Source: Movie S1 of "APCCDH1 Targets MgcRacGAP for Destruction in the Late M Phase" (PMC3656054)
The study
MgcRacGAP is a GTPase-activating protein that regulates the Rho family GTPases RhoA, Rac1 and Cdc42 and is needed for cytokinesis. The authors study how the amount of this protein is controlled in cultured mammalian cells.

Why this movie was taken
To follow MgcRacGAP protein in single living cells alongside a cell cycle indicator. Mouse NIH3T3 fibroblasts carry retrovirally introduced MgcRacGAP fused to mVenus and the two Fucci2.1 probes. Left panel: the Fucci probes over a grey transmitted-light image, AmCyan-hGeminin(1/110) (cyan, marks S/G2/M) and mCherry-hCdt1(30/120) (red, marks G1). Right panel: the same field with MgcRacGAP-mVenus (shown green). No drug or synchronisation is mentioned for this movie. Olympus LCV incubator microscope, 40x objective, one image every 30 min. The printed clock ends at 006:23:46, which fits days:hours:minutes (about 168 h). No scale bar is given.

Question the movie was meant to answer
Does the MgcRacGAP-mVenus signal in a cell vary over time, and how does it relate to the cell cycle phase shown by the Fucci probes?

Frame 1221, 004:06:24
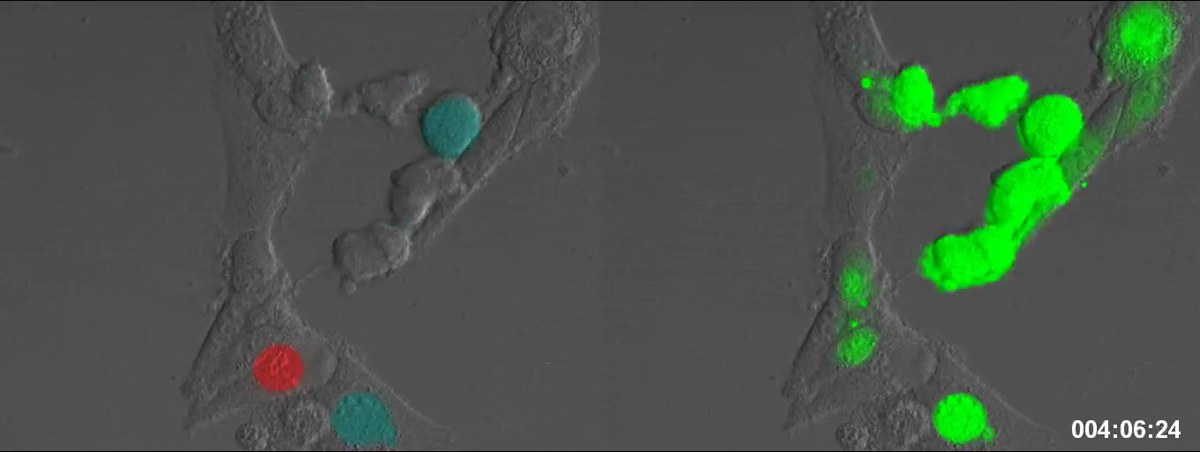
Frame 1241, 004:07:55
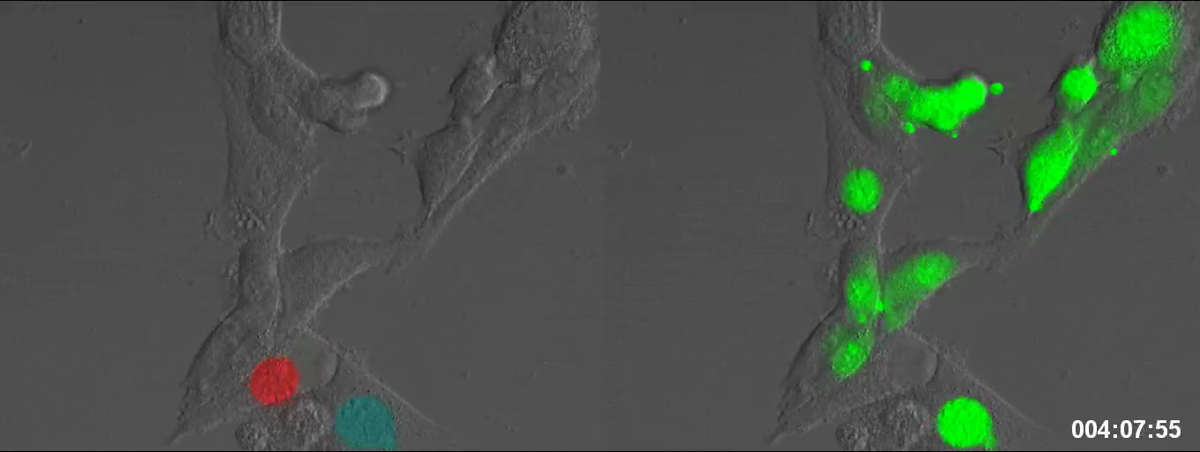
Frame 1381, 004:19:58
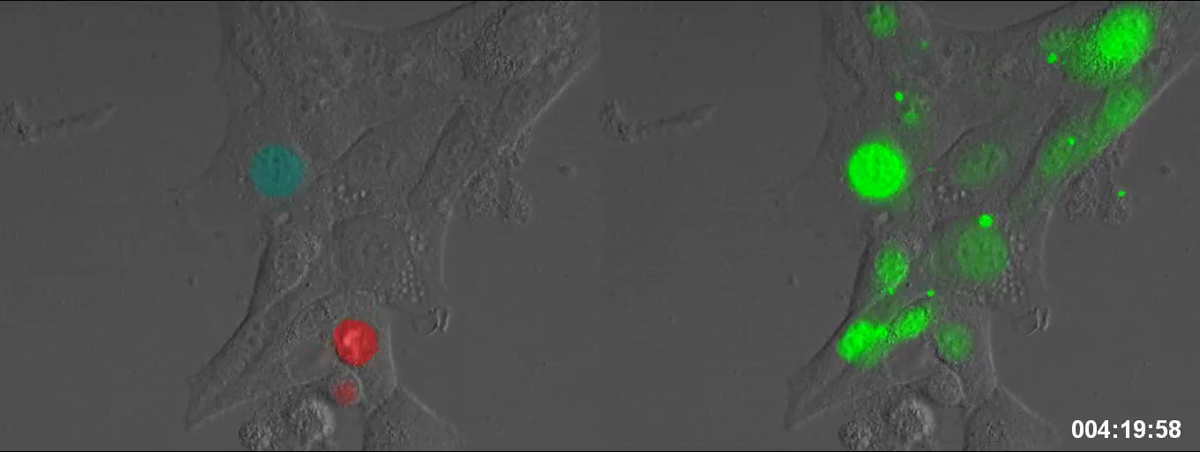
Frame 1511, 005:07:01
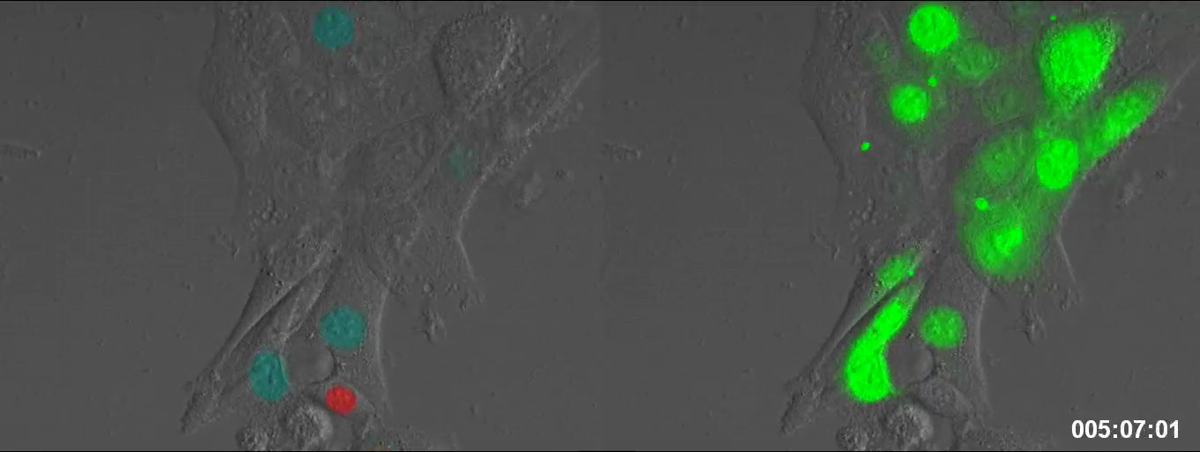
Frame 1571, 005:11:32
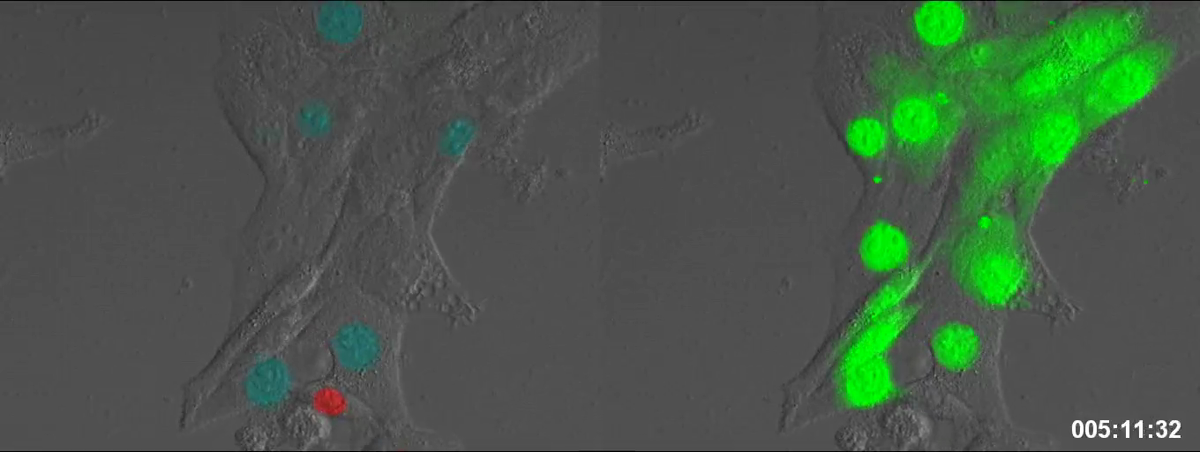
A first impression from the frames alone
MgcRacGAP is destroyed hours after geminin, including in a cell caught before furrowing. Geminin vanishes within about one 30 min interval, but MgcRacGAP remains bright in the rounded or newly split bodies and falls over roughly 1-4 h. At 006:12:11 a still undivided cell has almost no geminin and bright MgcRacGAP. Sequential ubiquitination would spare a cytokinesis protein until abscission is under way. A Cdc20-to-Cdh1 switch, local protection or slow turnover of excess protein could all produce the delay; the movie does not separate them.

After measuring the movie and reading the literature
Cytokinesis protein fades more slowly than geminin
In all five divisions measured, the tagged division protein MgcRacGAP stayed visible for about one to three hours after the marker geminin had gone, as the paper's own graph already shows in milder form, but when its loss begins cannot be seen.

Untested first: the movie cannot show when MgcRacGAP starts to be destroyed, nor which ligase form does it. Its signal is clipped in mitotic cells in 5 of 5 divisions measured, and images are half an hour apart.

What is seen is an order of disappearance. As a cell leaves mitosis the APC/C ubiquitin ligase marks proteins for destruction, geminin among them. In 5 of 5 measured divisions the MgcRacGAP signal outlasts geminin. In the named cell, geminin is down to 16% while the body is still round, and MgcRacGAP looks bright. A second round cell shows the same. Below clipping, MgcRacGAP halves every 0.5-0.6 h in three usable traces and reaches about a tenth some 2-3 h after the geminin peak.

"Destroyed hours after" is too strong. One cell expresses little MgcRacGAP and is unsaturated before mitosis. By the first image without geminin it has only 22% of its mitotic MgcRacGAP, then 30%, and it is clear within about an hour. Pieces may have left the measured box, so this is a lower limit, but it suggests that much of the loss coincides with geminin loss. The unsaturated rim of the named cell had also dimmed by 17-20%, a weak measurement. Two cells counted by eye lose geminin over about an hour or more, one without a visible division.

The other two movies lack geminin. Wild-type MgcRacGAP-mCherry falls about twenty-fold after its peak in the one cell measured; the degron mutant halves during division and then stays flat. Thus part of the early drop is shape or focus, and the later part depends on the deleted region.

The paper plots the lag in Fig. 1A: MgcRacGAP is still at about a third when geminin reaches baseline at the first division. That same point means about two thirds went in the same interval. The text does not discuss the order but identifies Cdh1, not Cdc20, as the activator that matters. Aurora A and B show that a common start with different speeds is enough to produce such an order; Ect2 follows the same Cdh1 route.

Verdict: a true order of disappearance, already plotted, best read as slower turnover exaggerated by clipping and expression level. A later start remains possible but the little evidence on it is unfavourable.

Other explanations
1. Display ceiling and unequal sensitivity, about 0.25 as the main cause. For: green clips at about 225-255, cyan reaches only about 70; 44% of strong green pixels show almost no cyan; green appears before cyan in most rising cells. Against: order kept in the one low expresser, whose delay is however short.

2. Later start (Cdc20-to-Cdh1 handover or protection until abscission), about 0.1-0.2. For: Cdh1 dependence in the paper, and bright undivided cells (2, both saturated). Against: B, H's rim and Fig. 1A, above. Aurora A and B start together and differ in rate.

3. Excess fusion clears slowly. Likely contributes: B clears in about 1 h, brighter cells in 2-3 h. One low expresser only.

4. Local protection at midbody. May explain small lasting dots, not the diffuse pool.

5. Shape and relocation into daughter nuclei. Contributes: A1's sum rises 1.5-fold as it splits, and mutant S3 halves at division. Unlikely to give a 10-fold loss over 2 h.

6. Repeated stills. Rejected: distinct images keep the order.

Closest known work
Nearest: PMC3656054 (opened), same movie and lag plotted in Fig. 1A; left over as new are only the uncommented order and the two undivided cells.

PMC4716142 (opened, excerpts): Aurora A and B start to be degraded together, B more slowly, so B serves cytokinesis; many substrates do not need Cdh1 during exit. Same principle, different proteins.

PMC3158779 (opened, excerpts): Ect2, which acts with MgcRacGAP on RhoA, is degraded after mitosis via Cdh1; blots, no single-cell geminin comparison in the excerpts.

PMC9656288 (opened, excerpts): midbody proteins differ in timing and proteasome sensitivity; no RacGAP1-geminin curve in the excerpts.

PMC3585356 (abstract only): Gas2l3 is targeted by Cdh1 and not Cdc20.

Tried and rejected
Repeated stills as cause: rejected. Brightness alone as cause of the order: weakened by one low expresser, not ruled out for the size of the delay. Rim of the round cell to look past saturation: green down 17-20%, too uncertain to date the onset. Named-cell decay fit: discarded. My first version gave 30% for cell B and omitted the 22% one image earlier, and quoted only the flat part of S3; both are corrected here.

